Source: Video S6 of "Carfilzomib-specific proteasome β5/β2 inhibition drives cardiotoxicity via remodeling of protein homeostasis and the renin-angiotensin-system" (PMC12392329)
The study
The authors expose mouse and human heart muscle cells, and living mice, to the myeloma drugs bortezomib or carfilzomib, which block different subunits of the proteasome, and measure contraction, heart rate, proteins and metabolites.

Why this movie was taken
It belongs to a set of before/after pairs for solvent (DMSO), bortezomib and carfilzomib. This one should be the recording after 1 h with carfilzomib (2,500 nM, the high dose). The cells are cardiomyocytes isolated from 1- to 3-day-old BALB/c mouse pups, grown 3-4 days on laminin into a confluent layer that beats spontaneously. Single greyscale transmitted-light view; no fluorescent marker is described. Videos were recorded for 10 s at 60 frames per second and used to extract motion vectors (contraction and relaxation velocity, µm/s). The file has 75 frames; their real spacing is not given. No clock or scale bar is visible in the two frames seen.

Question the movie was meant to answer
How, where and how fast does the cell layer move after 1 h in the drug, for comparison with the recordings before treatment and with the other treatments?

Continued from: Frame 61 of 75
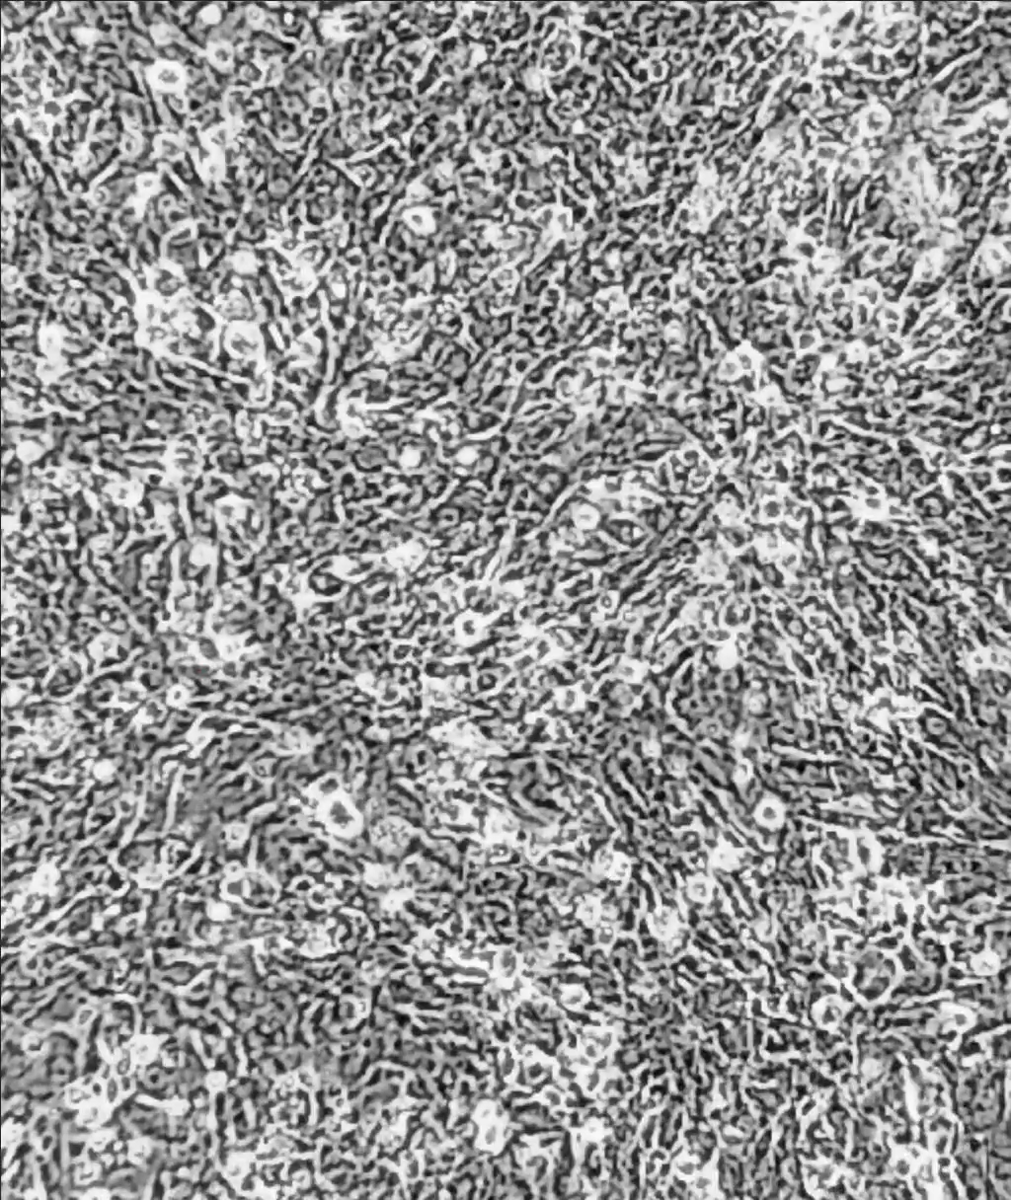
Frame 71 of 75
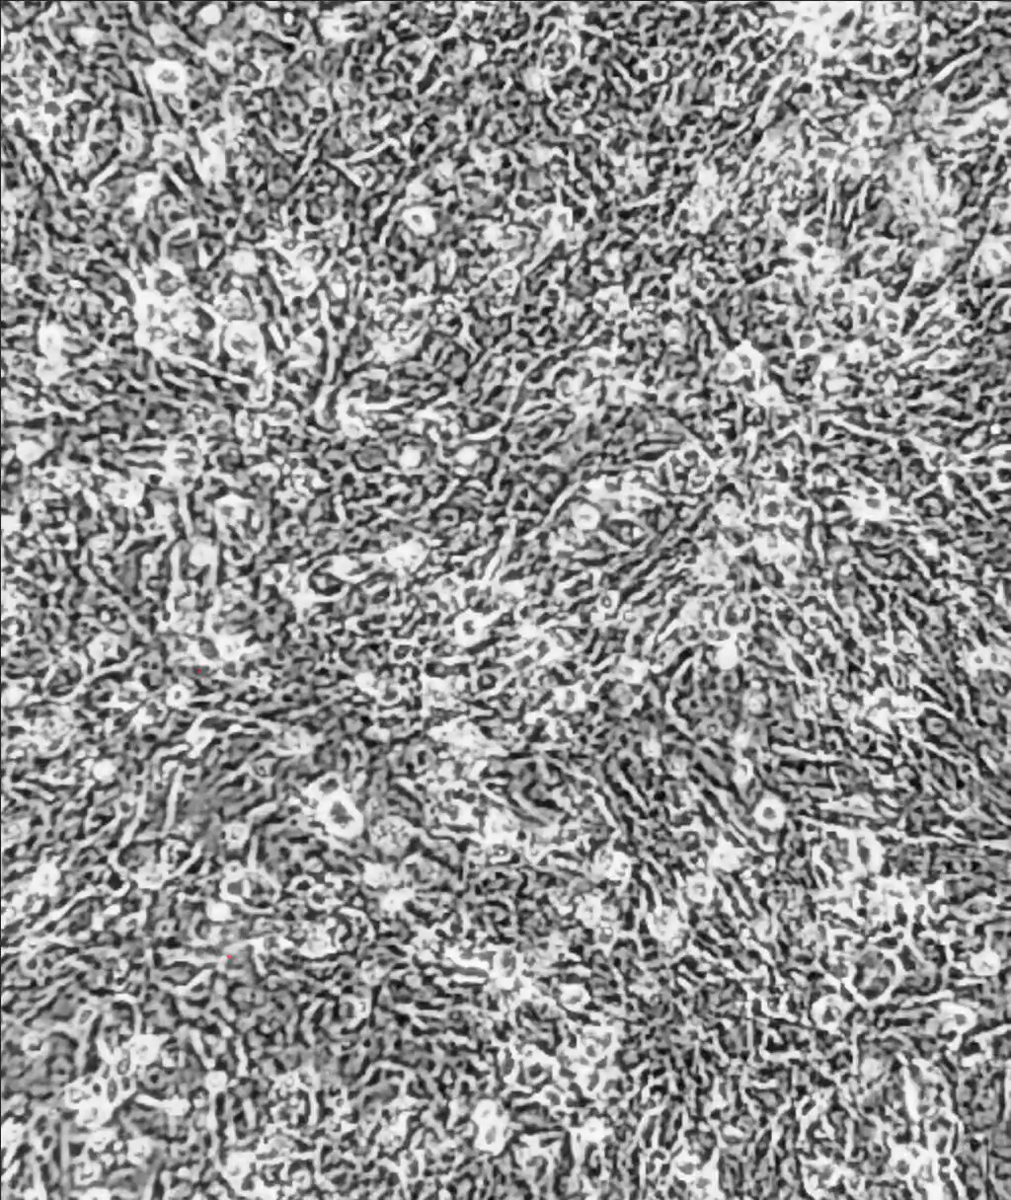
The sheet remains mechanically quiet, with only isolated flickers of detected movement: the elongated cells and the large bright-rimmed body keep their spacing, with no local shortening or recoil. The vector seen at frame 50 returns at the same place at frame 70, and at frame 71, as it fades, another appears over the slowly changing spot beside the small round body. That second vector probably reports this slow local change rather than a twitch. The first could be a small repeating movement of one cell; its twenty-frame spacing resembles the companions' beat cycle, but two events cannot establish a rhythm and detection noise would do as well. A coordinated contraction, spread through gap junctions, should recruit the cells between and around them, and in the companion sheets it raises several hundred vectors; here those cells show no shift.

Seventy frame intervals have now passed, about 1.2 s at 60 frames per second or 9.3 s if the file spans the full 10 s, and at least three companion beat cycles have gone by. Very rare firing, arrest or very weak force all still fit.

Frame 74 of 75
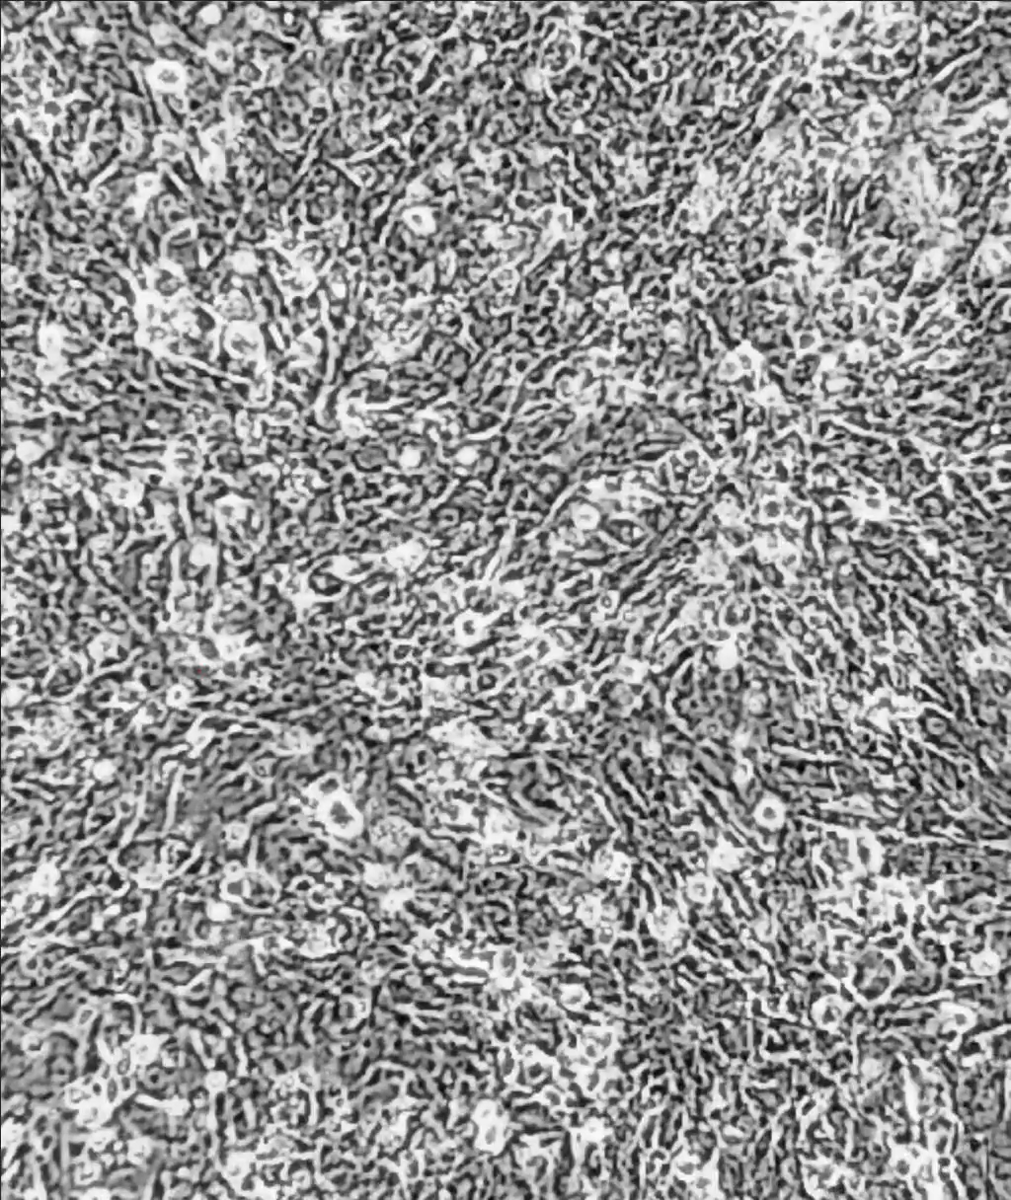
The sheet ends the recording as it began, with no beat. The vectors near the bright-rimmed body did not herald a contraction: the one on the slowly changing spot disappears, the other is reduced to a faint trace, and no neighbouring cells are recruited. They more likely reflect noise or tiny local movement than the first pull of a beat. In cultured strands of mouse ventricular cells, excitation travels at about 35 cm/s, or about 3 ms per millimetre [PMC4585316], so a propagated beat should engage the whole patch nearly together.

The quiet now spans about 1.2 s at 60 frames per second, or about 9.9 s if the file covers the full recording. All five companion sheets beat regularly and would have contracted three to four times even on the shorter reading, so this sheet is in arrest, fires very rarely, or pulls too weakly to see. The cells remain attached and unshortened, so the layer looks mechanically quiet rather than lost. The contrast fits an effect of high-dose carfilzomib, but the treatment is inferred from file order and the companions show other fields of cells; calcium or voltage imaging would be needed to find the failed step.

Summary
Neonatal heart muscle cells in such sheets normally pace themselves. Depolarization spreads through gap junctions, calcium entry and release activate the sarcomeres, and junctions pass the force between cells until calcium removal lets them relax. In this recording, probably after 1 h in high-dose carfilzomib, that cycle does not appear as movement at any point. From the first frame to the last, the elongated cells and the rounded bodies among them keep their spacing, and no patch shortens and recoils. The five companion recordings, by contrast, all beat regularly, every 16-22 file frames, with several hundred motion vectors drawn at each contraction. Here isolated vectors appear at one site at frames 50 and 70 and at a second at frame 71, and no neighbouring cells are recruited. The second site lies on a cell-sized spot that changes slowly and one-way through the movie. The cells stay confluent and attached, without progressive shortening. The quiet lasts about 1.2 s at 60 frames per second, or about 9.9 s if the file spans the full recording. Even the first covers three to four companion beat cycles, so arrest, very rare firing or force too weak to see fits better than a pause. Failed firing, calcium cycling and force production would look alike here.

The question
The movie answers the question largely: the layer does not detectably beat. Any displacement is about a tenth or less of what the more mobile patches of the beating companion sheets make, so there is no contraction to locate or direct. The vectors at frames 50, 70 and 71 mark at most tiny, isolated movement near the large bright-rimmed body, and may be noise. No velocity in µm/s can be given, because frame spacing and scale are unknown. Set beside the companions, which by file order are the solvent, bortezomib and pre-treatment sheets, this sheet alone is still, as expected if high-dose carfilzomib suppresses contraction. The link remains provisional: treatment labels are inferred, the fields differ, and each recording is a single example.

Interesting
1. The layer is still but intact, with no retraction or creeping shortening. This could mean a relaxed standstill rather than a calcium-overload contracture, although steady tension already present would be invisible. I am confident of the stillness and unsure of its cause. At 2,500 nM carfilzomib probably blocks β2 as well as β5, since only about 30-100 nM for 1 h is β5-selective [PMC8773591]. Voltage and calcium imaging, traction force microscopy and electrical pacing would locate the failed step; subunit-selective inhibitors would test which block matters.

2. No region visibly twitches alone. This fits loss of pacing or force across the patch better than uncoupling of strongly firing cells. One site is flagged twice, twenty frames apart, close to the companions' beat cycle; this could be a remnant of local activity, but two tiny events may be noise. Confidence is low. Optical mapping during point stimulation, with longer recordings, would test whether excitation still starts and spreads.

3. The cells form patches with different orientations, and rounded bodies are scattered among them. Opposing pulls could hide weak contraction, but the companion sheets are also patchy and still move visibly, so orientation alone is unlikely to explain the stillness. The rounded bodies may be dying or loosely attached cells. Sarcomere and viability staining, plus patterned aligned sheets, would test both.

